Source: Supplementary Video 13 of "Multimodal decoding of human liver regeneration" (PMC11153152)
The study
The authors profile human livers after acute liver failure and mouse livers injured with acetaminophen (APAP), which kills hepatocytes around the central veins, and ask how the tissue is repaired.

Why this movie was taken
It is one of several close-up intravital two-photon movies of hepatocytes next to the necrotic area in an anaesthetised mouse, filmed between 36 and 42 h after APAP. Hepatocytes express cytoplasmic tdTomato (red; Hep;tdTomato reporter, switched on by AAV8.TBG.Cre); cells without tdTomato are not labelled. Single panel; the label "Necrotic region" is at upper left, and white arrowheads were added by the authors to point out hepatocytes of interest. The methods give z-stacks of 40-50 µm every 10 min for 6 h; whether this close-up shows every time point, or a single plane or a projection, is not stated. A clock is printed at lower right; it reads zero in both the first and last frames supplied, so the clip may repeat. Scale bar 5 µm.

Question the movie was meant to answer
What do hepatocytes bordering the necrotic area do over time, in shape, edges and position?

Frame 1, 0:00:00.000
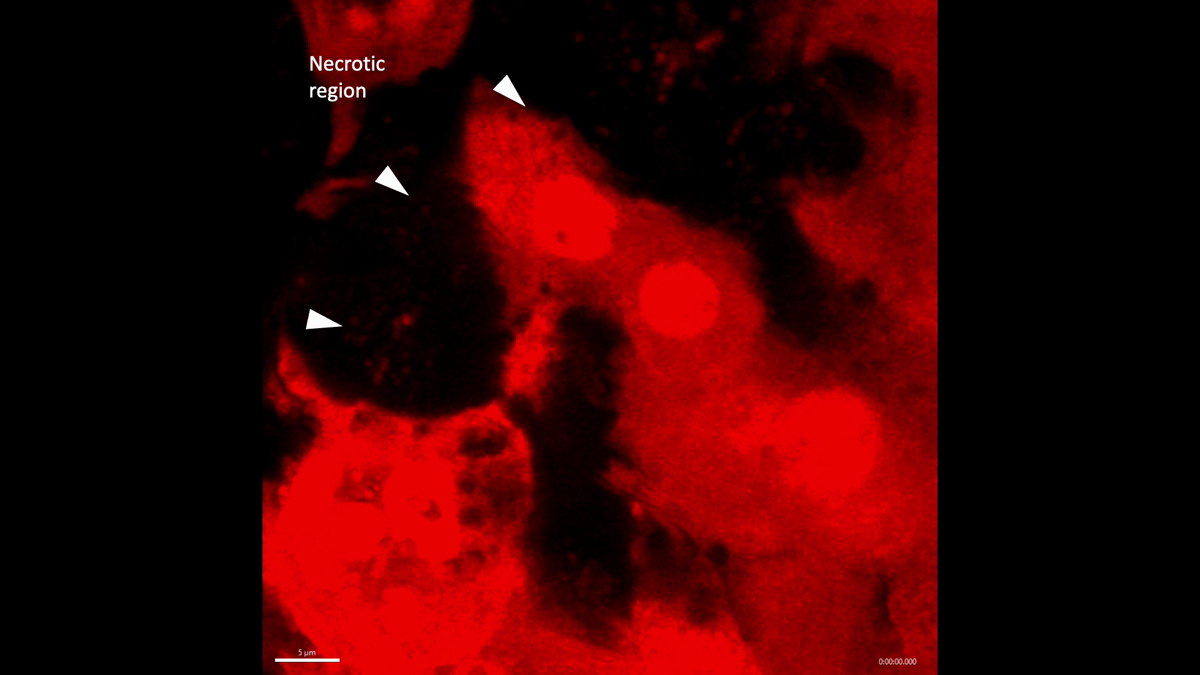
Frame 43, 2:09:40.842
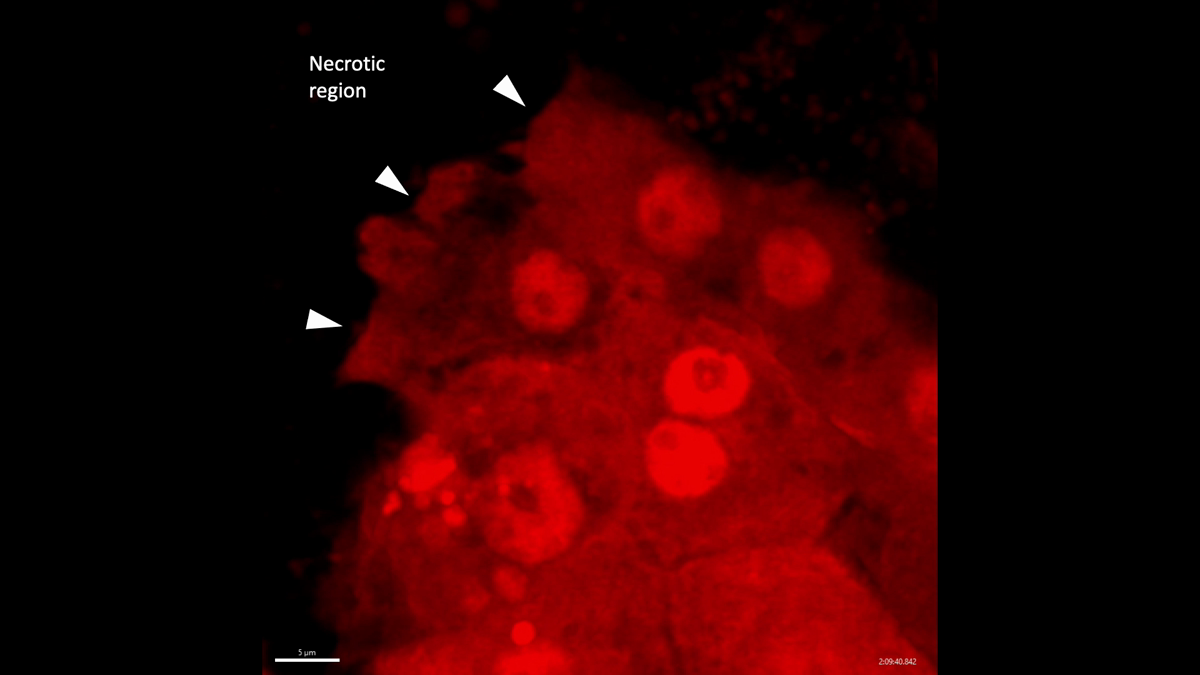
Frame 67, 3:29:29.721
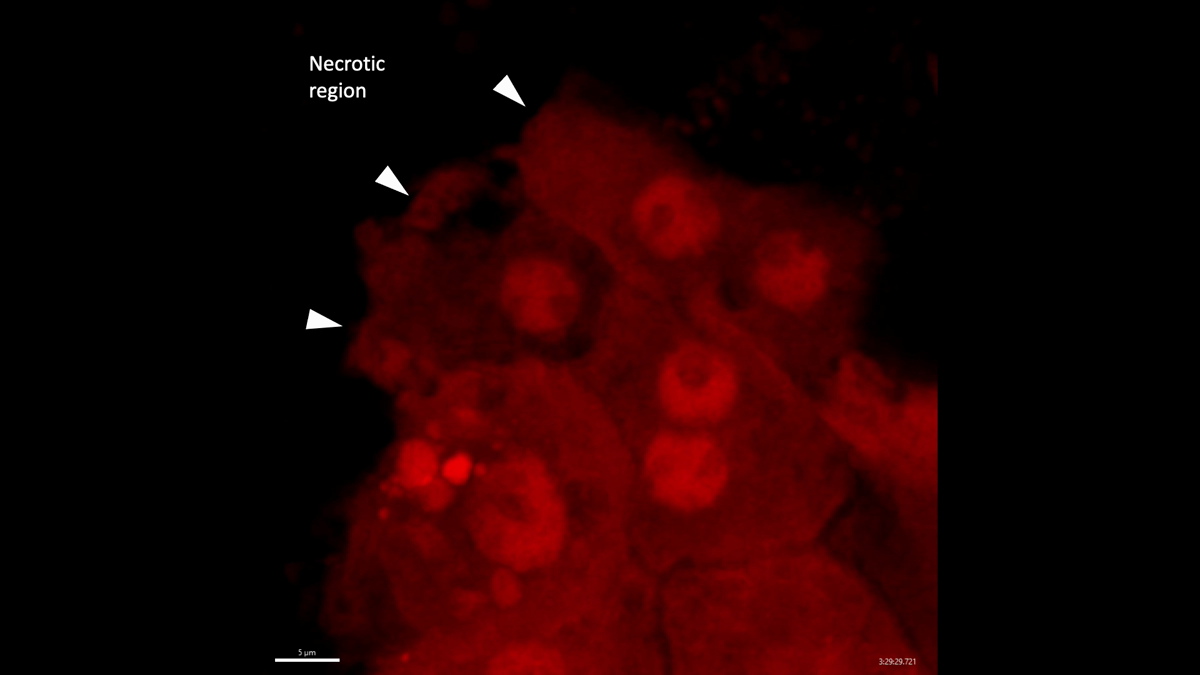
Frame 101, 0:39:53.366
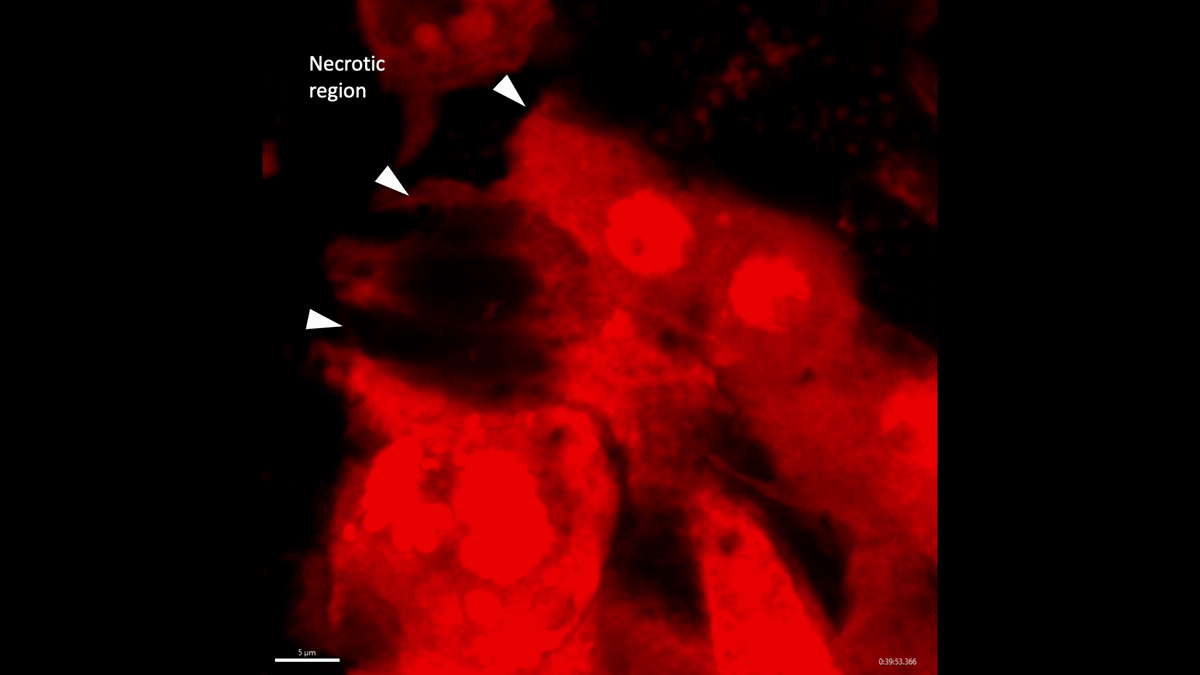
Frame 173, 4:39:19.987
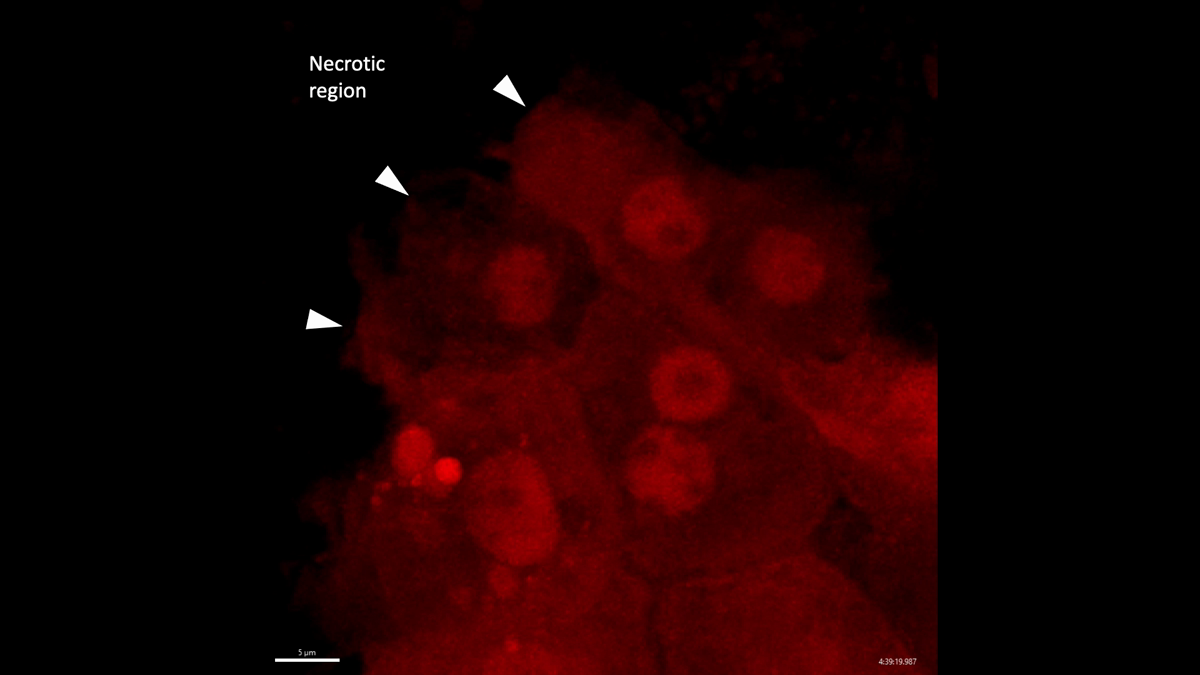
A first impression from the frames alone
The edge hepatocyte may lie as a thin bowl beneath or around a dead cell's remains. Frames: labelled cytoplasm enters the space from the rim and leaves the centre dark longest, at 0:40-0:50. After about 1:20 the edge hepatocyte fills the site, with cytoplasm about half as bright as the cells behind (Note 10). Its nucleus looks roughly as bright as the tapered cell's nuclei, which argues against low reporter content and for thin cytoplasm. Inference: a convex cell entering the imaged plane would appear centre first, so rim-first filling suggests a concave upper surface. The cell could be spreading under the remains as a thin sheet or cupping them, and refocusing alone would then have revealed a real wrapping geometry. A sinking plane through a passive hollow looks similar.

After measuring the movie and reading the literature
Rim-first filling fits a shifting image plane
One round dark space beside dying mouse liver tissue does fill from its edges inward, but the imaged plane appears to move at that moment and all four ordinary gaps measured in the same recording fill the same way, so the movie gives no specific evidence that a liver cell cups dead remains.

First, what cannot be tested: the file holds no x-z sections, z positions or dead-cell marker, so a cup can be neither shown nor excluded.

Beside a necrotic patch in an APAP-injured mouse liver, a round unlabelled space about the size of a hepatocyte lies between two labelled cells. The first reader saw it fill from the edge and suggested that the cell appearing there is a thin bowl under a dead cell.

The filling order is real at this one site. At 0:40 the border reads 79 and the core 14, no filled patch is detached from the rim, and a synthetic centre-first filling scores clearly differently. The cell that appears has dim front cytoplasm, 73 against 118 in the tapered cell at 1:59, with similar nuclei, 190 against 181 and 175. A ring-based ratio was not distinctive at first.

What fails is the step from order to bowl. In these minutes the whole image changes: a cell at upper left vanishes, two nuclei appear behind, and gaps between live cells close. Videos 8, 10 and 12 print the same clock to the millisecond. In 4 of 4 movies of this acquisition, image similarity is low at the same early steps, then near-perfect, even across later 20-min intervals; 3 of 4 show a common sideways jump. Inference: the imaged plane moved through the tissue.

A plane passing down a tapering gap sees it close from the walls. All 4 comparison gaps, two here and one each in Videos 10 and 12, fill border first, three of them with a relatively emptier core than this site. So the order cannot tell a cup from a passive hollow above an ordinary neighbour. The hollow is also not one bowl: a front lobe, an oval, a ridge, a second trough and the nucleus lie side by side, and its upper-left wall is incomplete.

Against my reading: the authors state that they corrected xyz drift, Video 8 gave no measured sideways jump, and this crop is less stable than the others between 0:40 and 1:00, so some real cell movement may be mixed in. The dim cytoplasm leaves a flattened cell possible; vacuoles or partial sampling are alternatives. Scan-motion stretching was tested and not supported.

The paper reports ruffling and lamellipodia, not cupping. Extended Data Fig. 8h compares times on either side of the shift. Hepatocytes engulfing dead cells is already reviewed.

Verdict: observation confirmed, interpretation not supported, most likely a change of imaged plane. The early part of this acquisition should not be read as cell behaviour without the original stacks.

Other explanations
1. Real cup or underlying sheet, revealed by refocusing (about 6%). For: rim-first order; dim front cytoplasm with a normally bright nucleus (1 cell); a thin labelled arc partly bounds the upper left at 0:00-0:20; hepatocyte-sized hollow with faint granules. Against: several upper-left rays at 0:00-0:20 never exceed 40, so the wall is incomplete in that plane; no single bowl; the same order in 4 of 4 ordinary gaps. 
2. Uneven top of a spread cell, front lobe and nucleus high with a dip between: part of the favoured explanation; fits; untested in depth. 
3. Real movement into the hole in an hour (about 8% as the main cause, may co-occur). For: this crop is less stable than the others at 0:40-1:00. Against: simultaneous changes elsewhere. 
4. Dim cytoplasm from vacuoles, partial sampling or low reporter: open; similar nuclei argue against low reporter. 
5. Scan motion stretching the oval horizontally: tested and not supported. The site's vertical/horizontal gradient ratio is 0.93-1.26 at 0:40-1:00 against 1.08-1.21 in later stable frames, and the low gap and right cell show no rise.

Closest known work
PMC5790054 (opened) is nearest: review stating that hepatocytes engulf apoptotic and necrotic cells, with fixed human tissue showing invaginations around small apoptotic cells, and discussing paracetamol injury. Same: hepatocyte enclosing a dead cell. Differs: fixed tissue, no live sheet beneath a whole necrotic hepatocyte. PMC7247839 (opened): review; neighbours proposed to meet dying hepatocytes first; no such live imaging in passages read. PMC7057271 (not opened, abstract): hepatocyte lamellipodia or blebs enclose live CD4 T cells. PMC10378165 (not opened, abstract): macrophages encapsulate necrotic areas. PMC11153152 (source, opened): ruffling edge hepatocytes, no cupping. What is left as new: nothing shown; a live thin cup under a whole necrotic hepatocyte would be new detail, but is untested here.

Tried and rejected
The first control-gap mask covered the whole image; those lines of a check were discarded and the test redone in a check. Template matching to Video 6 gave weak small-scale matches and its clock differs by about 0.3 s, so it is not treated as the parent field. Ring-based nucleus/cytoplasm ratio rejected as a thinness measure because rings include neighbours. Horizontal scan-motion stretching, suspected by eye, was measured and dropped. Video 14, on the other clock, also dips at 0:20-0:40 (0.85) but remains variable later (median 0.95), so it is not counted for the shared shift.

